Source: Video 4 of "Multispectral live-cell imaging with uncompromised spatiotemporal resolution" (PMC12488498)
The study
The authors build an eight-camera module that splits emitted light by wavelength, and an iterative algorithm (RLSU) that computationally assigns the light to individual fluorophores. They test both on living cells.

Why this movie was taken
It is one of the spinning-disk confocal tests in which a live-cell dye is added to a six-protein label set. Living human U2OS cells were transfected with the ColorfulCell plasmid and incubated with SPY555-tubulin; no other treatment is described. Single panel, colour merge of unmixed channels, with colours as printed: nucleus (TagBFP, purple), plasma membrane (Cerulean, dark blue), mitochondria (mAzamiGreen, red), Golgi (Citrine, green), ER (mCherry, tan), peroxisomes (iRFP670, magenta), microtubules (SPY555-tubulin, pale cyan-green). Colours are assigned for display. 25 frames; printed clock 0 to 360 s, so about 15 s apart if evenly spaced. Imaged at 37 °C. The scale bar length is not given for the movie.

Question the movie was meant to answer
How are the seven labelled structures distributed in a living cell, do they appear as separate signals, and how does each change over six minutes?

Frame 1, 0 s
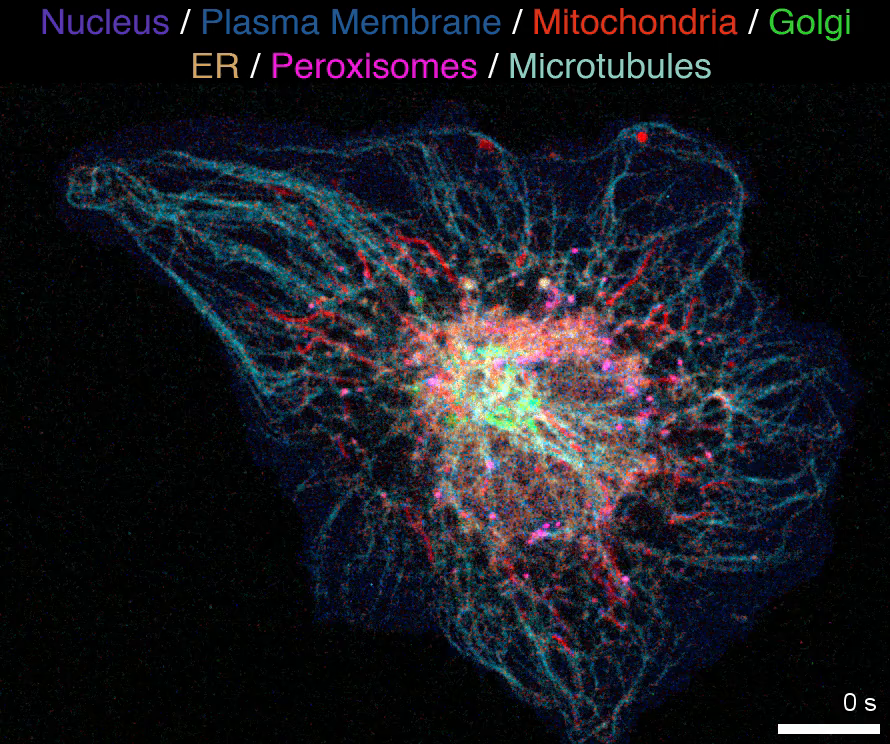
This is a single, well-spread interphase U2OS cell whose organelles are arranged on a microtubule framework. In mammalian cells generally, dynein carries Golgi membranes inward along microtubules, kinesins pull ER and mitochondria outward, and peroxisomes ride or tether to the same tracks. The movie asks whether these compartments can be told apart in one living cell, and which of them rearrange within six minutes.

At the start, the SPY555-labelled microtubules spread from the cell centre, bundle into a long tapering arm and bend along the margin, with a coil at the arm's tip, probably where growing ends were deflected by the membrane. The plasma-membrane marker extends faintly beyond them as thin lamella. The Golgi forms a compact cluster where microtubules are dense, probably near the centrosome. ER signal is concentrated around it, and mitochondria crowd there too but send separate threads outward, many parallel to microtubules, as expected for organelles stretched along tracks. Peroxisomes are discrete puncta, mostly in the inner cytoplasm, some of them clustered.

The nuclear marker is hard to isolate: two rounded, dimmer areas flank the Golgi, so the cell may have two nuclei or one lobed nucleus, with overlying ER and mitochondria obscuring the outline. One frame cannot show motion, but the extended mitochondria and gathered Golgi suggest a healthy cell.

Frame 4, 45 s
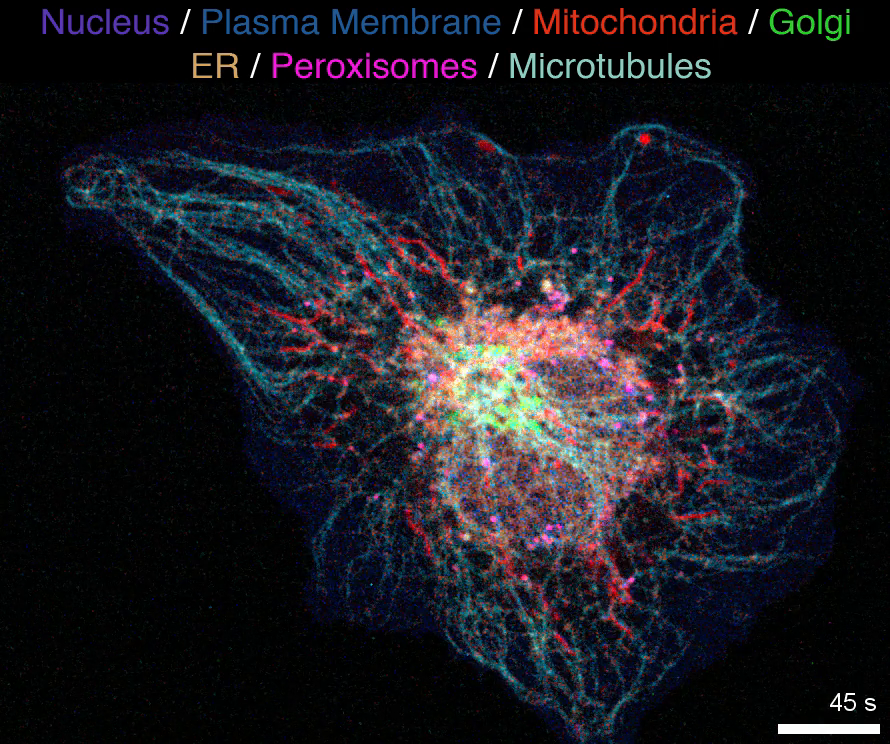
Over these 45 s the cell keeps its overall layout while individual organelles shuffle within it. The margin and main Golgi cluster barely move, so organelle traffic is outpacing any cell migration. Peroxisomes mostly stay in the same neighbourhoods. The group beyond the perinuclear mitochondria briefly strings out and then gathers again, while the group over the lower nuclear region loosens into separate puncta. Such short, reversible shifts fit tethering or jostling by microtubules and ER better than sustained motor runs.

A small Golgi-marker spot outside the main cluster stays nearly still until 30 s, then appears closer to the cluster by 45 s. It may be a carrier or fragment pulled inward by dynein, although this gap could hide a swap between two spots. Peripheral mitochondria bend and shift slightly, and the microtubule coil at the arm's tip changes shape, probably through bending and growth.

Microtubules now trace a clearer curved edge around the lower nuclear region, favouring two nuclei or two lobes, though a slight focus change could contribute.

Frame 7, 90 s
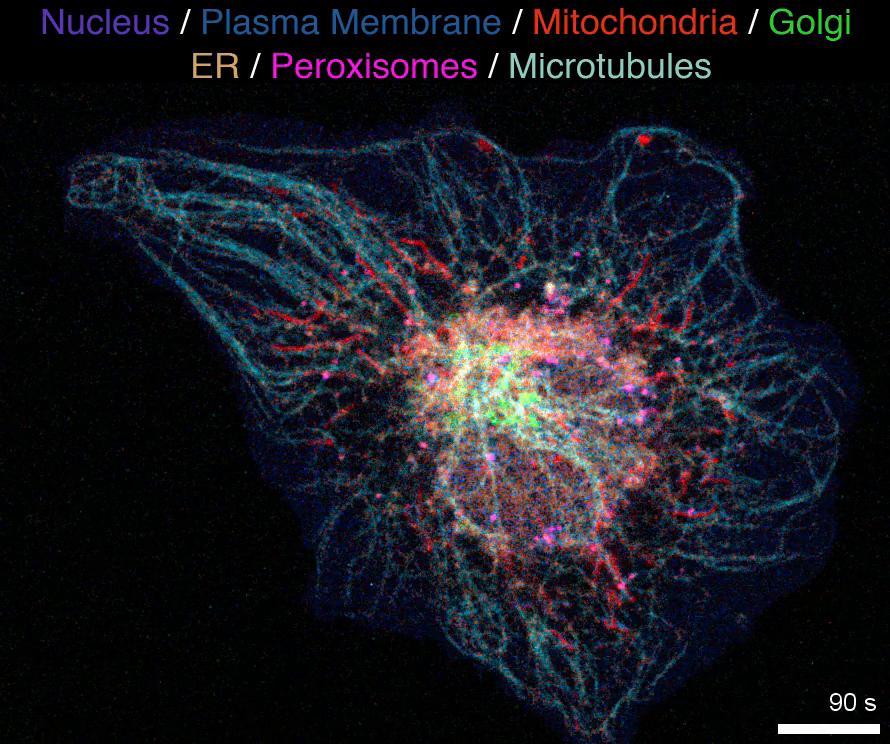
The cell keeps remodelling its peripheral microtubules while its centre stays put. At the arm's tip the coil opens into rounder loops, and from 75 s filaments gather along its outer side into an arched bundle, where microtubule signal rises by about two thirds relative to the whole cell. A small looped microtubule also hangs from the marginal bundle inside the upper lobe. Growth against a margin that barely moves, with motors pulling on the filaments, would probably bend them this way. By 75 s an arched microtubule also shows above the perinuclear mitochondria and persists, by growing, sliding or entering focus.

Mitochondria toward the arm change more than the Golgi: short pieces now line up as one longer thread. That could be stretching along a track or fusion, but continuity is not proven. Beyond the upper right flank, the gap between a curved mitochondrion and its branched neighbour narrows to almost nothing.

The upper of two peroxisomes over the lower nuclear region stays on the microtubule crossing it but edges slightly toward the Golgi, so it is associated with the track without being fixed in place. The group beyond the perinuclear mitochondria thins without a clear outward run.

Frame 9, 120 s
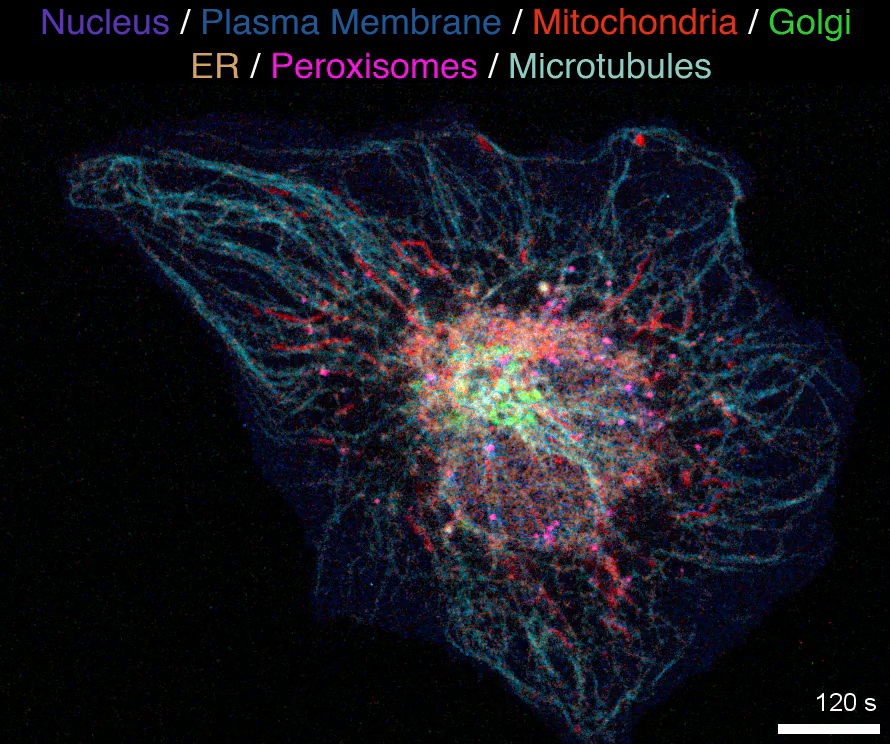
The cell joins part of its outer mitochondria in this interval while the Golgi holds its place between the nuclear regions. Beyond the upper right flank, the narrow gap between a curved mitochondrion and its branched neighbour closes by 105 s and stays closed at 120 s. Fusion, end-to-end contact or a tubule rising into focus could all do this; marker continuity alone cannot tell which. The Golgi marker outlines small rings and rounded patches, but similar ones were visible earlier, so no lasting rearrangement of cisternae need be inferred.

The upper peroxisome over the lower nuclear region creeps along its filament toward the Golgi, by nearly a tenth of the scale bar, while the lower one stays put. Slow minus-end transport or sliding of the filament fits this better than fixed anchorage. In the upper lobe the small microtubule loop persists, and a second strand begins to buckle away from the marginal bundle.

A compact spot carrying several labels drifts slightly beyond the perinuclear mitochondria, and another at the lower nuclear edge, bright until 75 s, shows there again. These may be lysosomes holding fluorescent protein or autofluorescent material. All markers dim by roughly a tenth at 120 s, so fainter threads then are not evidence of fission or disassembly.

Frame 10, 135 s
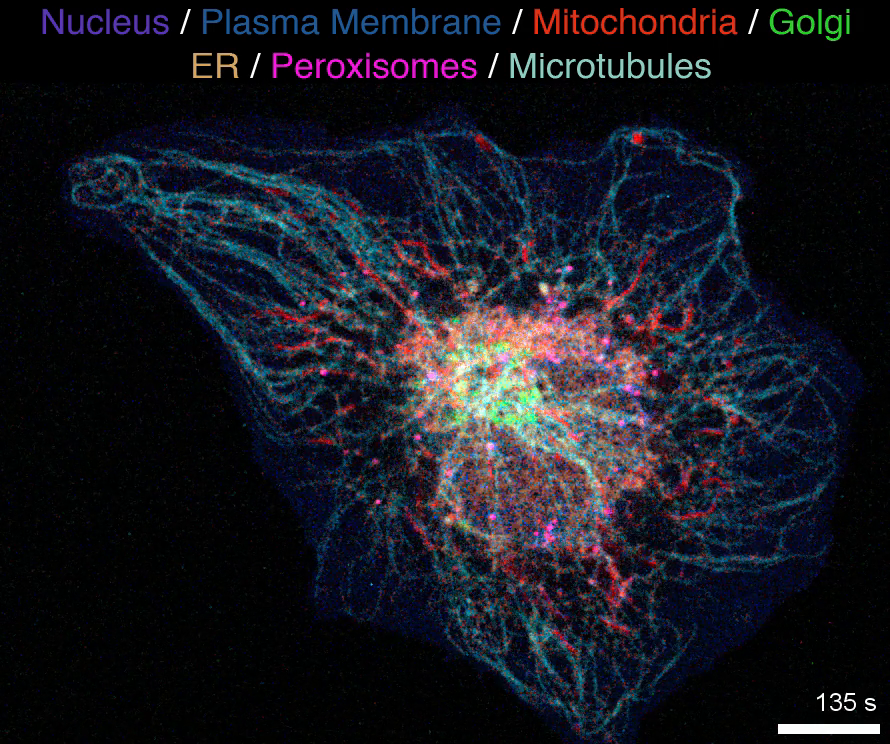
The cell mostly holds its organelles in place over these 15 s, and several become easier to trace as every marker regains the brightness lost at 120 s. The microtubule from the Golgi region across the lower nuclear area still passes through or beside both peroxisomes. The upper one, which had been creeping toward the Golgi, now stops, as if it had reached a docking site or a tether; overlap in projection cannot prove attachment.

The Golgi's footprint is centred where it was, which argues against a lasting reorganization of cisternae. Beyond the upper right flank, the curved and branched mitochondria remain joined, and outside the lower right flank a mitochondrion reads as a longer thread with its outer end turned up, as expected for a tubule bending along microtubules.

Real movement is clearest at the arm's tip, where the outer arch becomes one continuous bundle and the inner filaments gather into a rounder coil, probably as motors and growth bend them against the membrane. The multi-label spot beyond the perinuclear mitochondria looks elongated but barely travels, consistent with a lysosome changing shape or two unresolved vesicles.

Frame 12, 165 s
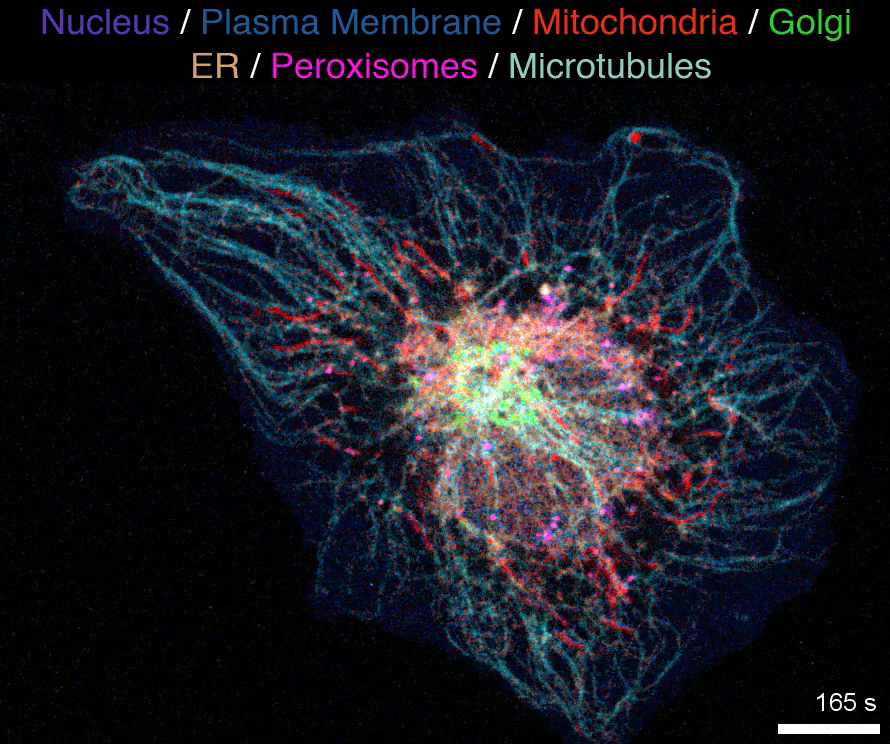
The cell gathers peroxisomes on the far side of the right nuclear flank while its overall architecture holds. Single spots there at 135 s become a brighter cluster by 165 s, with about twice the marker signal, where a microtubule bundle running out from the Golgi region ends or leaves focus. Peroxisomes probably reach it by short motor-driven moves, though some may have risen into the focal plane. The two peroxisomes over the lower nuclear region stay put beside their filament, compatible with tethering or a pause after the upper one's creep.

Beyond the perinuclear mitochondria, peroxisome signal comes to lie directly against the multi-label spot by 165 s. If that spot is a lysosome, this could be a contact of the kind known between these organelles in other cells (PMC7344225), but proximity in projection does not prove one. A small Golgi-marker body also becomes clear at the lower nuclear edge from 150 s, away from the main cluster.

Microtubules over the lower nuclear region become more numerous: a short one appears at 150 s and sharpens, and the left edge now looks doubled. Growth, sliding or a small focus shift toward the nuclear surface could do this. At the arm's tip the outer arch thickens further while the inner loops flatten beneath it.

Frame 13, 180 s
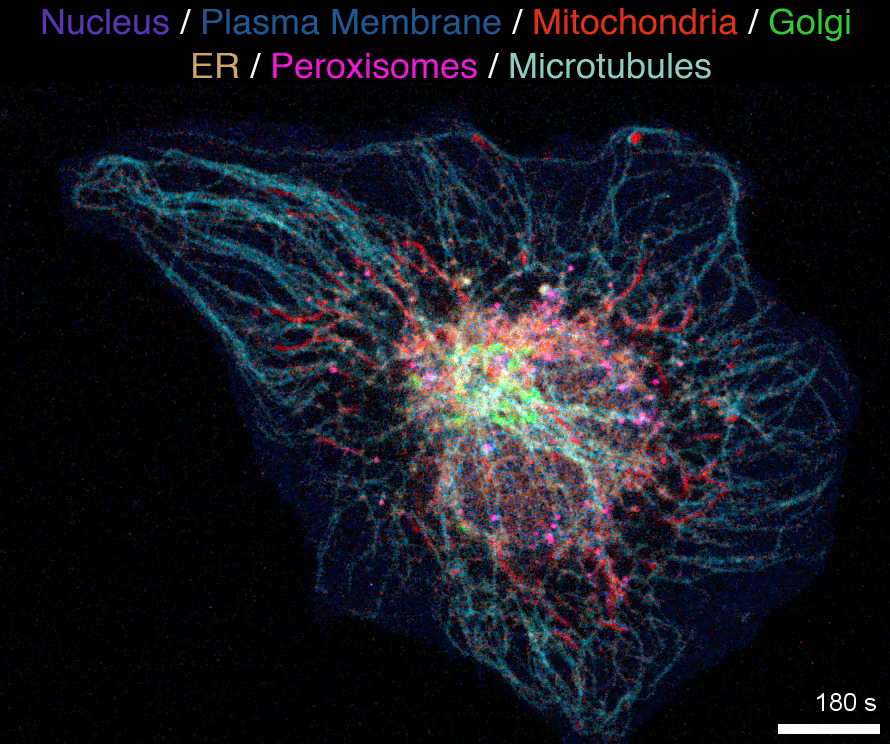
The cell reshapes its outer mitochondria over these 15 s while the Golgi and nuclear regions hold still. Outside the lower right flank, the long V-shaped thread thins and reads as separate pieces. Fission could do this, but part of the tubule may have left focus and mitochondrial signal dips across the cell. Beyond the upper right flank, the three-pronged network keeps the link it already had, and that persistence favours a real join over a chance overlap. On the arm side, another mitochondrion reads as a longer thread toward the cell centre, probably lying along microtubules.

Near the perinuclear mitochondria, the second multi-label spot, diffuse at 165 s, becomes compact again slightly farther out. This fits a lysosome-like vesicle moving or returning to focus. Its neighbour barely moves and keeps peroxisome signal against its side.

The peroxisome cluster at the right flank tightens a little at the bundle's end without losing signal, so the gathering has lasted at least 15 s. The short microtubule over the lower nuclear region is no longer distinct, consistent with disassembly or focus, yet the peroxisomes there hold position.

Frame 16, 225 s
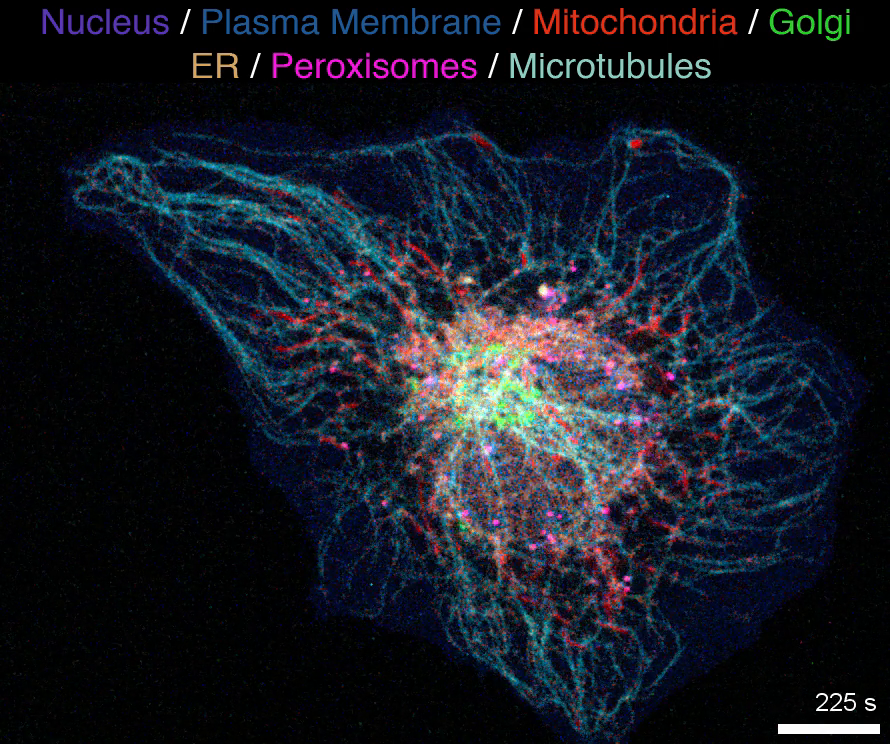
The cell loosens its peroxisome cluster while its Golgi and nuclear regions hold still. The group at the bundle's end past the right nuclear flank spreads into separate puncta at 195 s, falls to its weakest at 210 s and partly recovers by 225 s, so that gathering was temporary, though some may have left focus. One peroxisome just outside this flank creeps outward by about a sixth of the scale bar, at first along a thin mitochondrion. On the arm side below the Golgi, one peroxisome leaves view by 195 s, while another, already beside a mitochondrion, stays at that mitochondrion's end through 225 s. They are probably separate organelles, so no long run is shown. Peroxisome signal also remains against the lysosome-like spot.

The three-pronged mitochondrial network stays joined throughout, whereas the thread outside the lower right flank fades to fragments by 210 s and shows only a short bent piece at 225 s. Fission, retraction or loss of focus could explain this. Its fading is not only the abrupt whole-field drop in mitochondrial relative to microtubule signal at 195 s, which probably comes from display or unmixing.

The arm keeps its thick outer arch of microtubules over a flattened loop.

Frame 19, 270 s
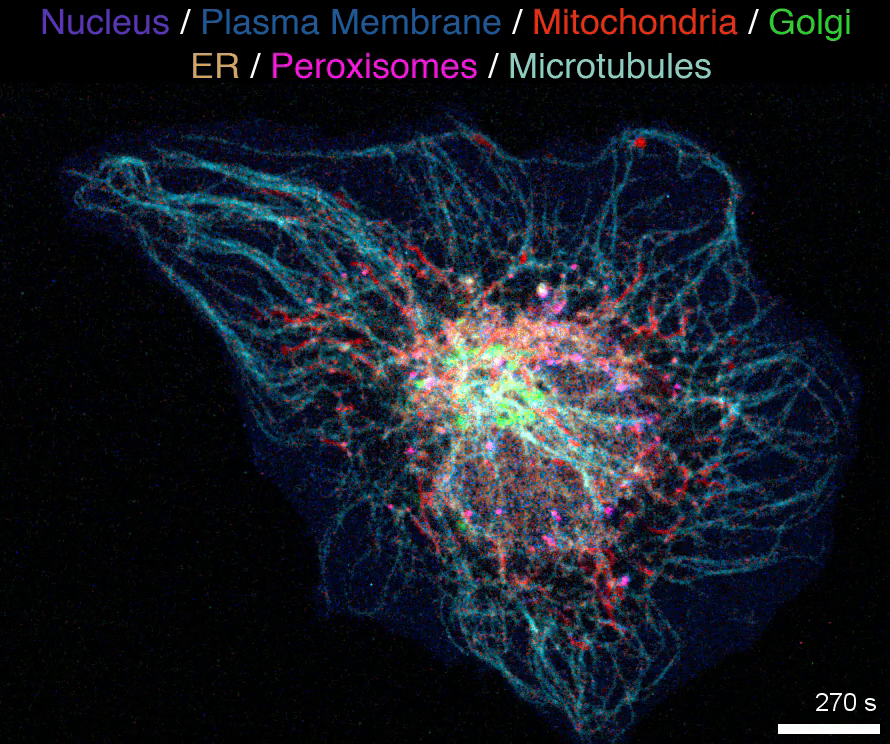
The microtubule array shows its organizing centre most clearly in this interval. By 240–255 s, thick bundles sharpen and converge inside the Golgi cluster, then run out between the two nuclear regions and along the edge of the lower one. This supports the earlier guess that the centrosome lies there, although Golgi membranes can also nucleate microtubules, and a small focus shift may explain the sharpening better than new growth.

The filament crossing the lower nuclear region loses its far half from 255 s while the half nearer the Golgi stays distinct. Shortening from the plus end would look like this, as would the far end dipping out of focus. The upper peroxisome holds position and the lower one shifts only slightly, so neither depends visibly on that far half.

Elsewhere, peroxisomes crowd together: separated spots below the nucleus form one broader spot at 240–255 s that shrinks again by 270 s, which fits close approach rather than fusion. The one outside the right flank stops creeping after 240 s.

The three-pronged mitochondrion remains joined. Beyond the upper right flank, the straight mitochondrion draws its outer end further toward the cell centre, probably by retraction along its track or tilting.

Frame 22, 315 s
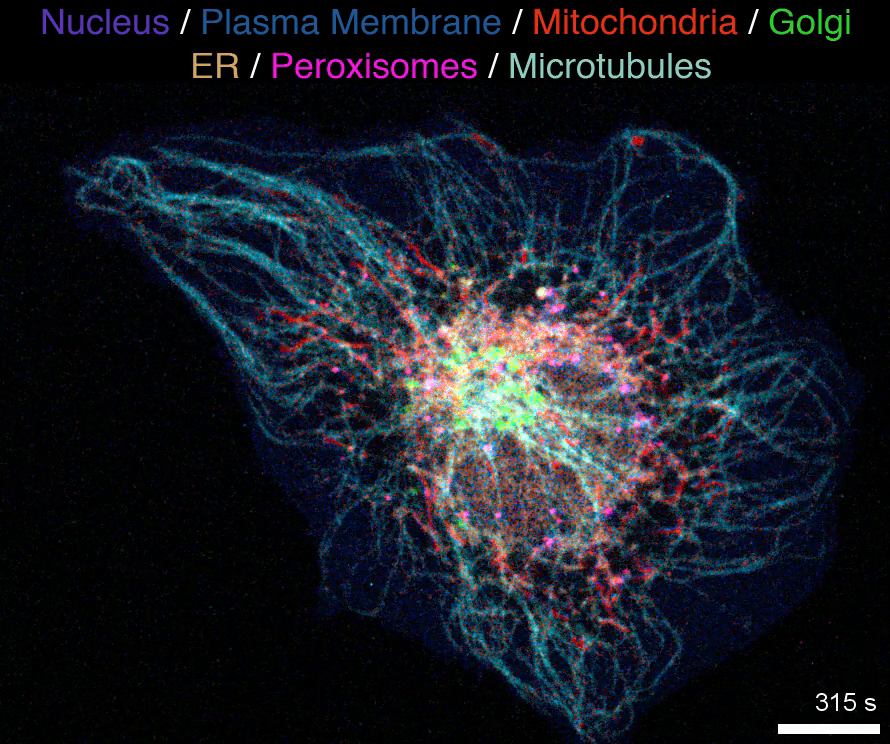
The cell rearranges microtubules around its nuclear regions while the Golgi and the converging bundles hold their place. The filament crossing the lower nuclear region stays sharp in the half nearer the Golgi, running from beside the same nearly stationary peroxisome, while its far half returns only faintly. A lasting difference between the halves fits a shortened microtubule, or one whose far end lies outside focus, better than repeated fading and return of the whole filament. The thick bundle between the nuclear regions spreads into clearer branches by 300–315 s, one curving down the lower nuclear edge and another running farther outward, probably through sliding or separation of existing microtubules.

Peroxisomes at the right nuclear flank brighten again at 285 s and form a compact group by 300 s, so their gathering there recurs, perhaps at a shared docking site, though focus may contribute. The bright peroxisome outside that flank is no longer at its stopping place from 285 s; a fainter one nearer the nucleus was already there. Outside the right flank, a curved mitochondrion reads as longer at 300 s, then less continuous at 315 s, so fission is unproven. The bright lysosome-like spot stays almost still with peroxisome signal still against it, a proximity that has now outlasted two minutes.

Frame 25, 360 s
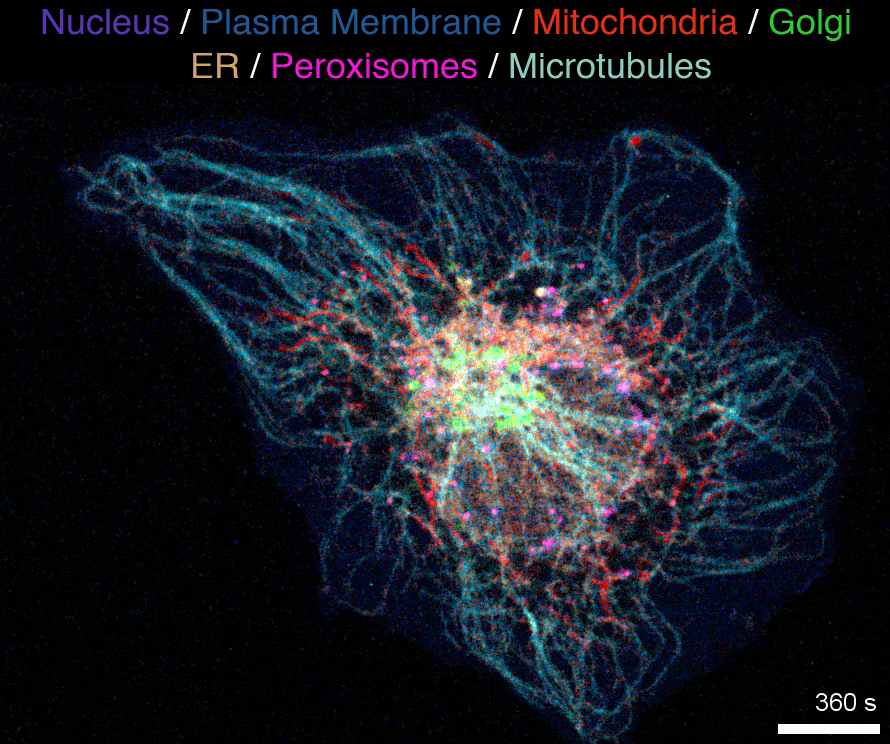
The cell ends the six minutes with its layout intact: the Golgi, both nuclear regions and the margin nearly hold their places while microtubules and organelles rearrange around them. The microtubules along the left edge of the lower nuclear region read as a thick bundle at 345 s, then thin again by 360 s, as if filaments briefly overlapped or came into focus. The bundle from the Golgi region spreads into several strands between the nuclei. The thick bundle in the lower marginal lobe remains, a long-lived part of the array seen since the first minute.

The filament over the lower nuclear region remains short and fades a little, yet its peroxisomes stay put, so their anchorage remains unresolved. Peroxisome signal stays beside the lysosome-like spot, though slightly farther off at 360 s; over three minutes of proximity favours a lasting association over chance passage.

The straight mitochondrion beyond the upper right flank keeps its shortened form, its outer end now withdrawn by about a third of the scale bar since the start. The three-pronged network beside it is still joined. One of the two mitochondrial-marker bodies at the upper margin has almost vanished by 330 s, having left focus, dispersed or moved away, while the other persists, dimmer.

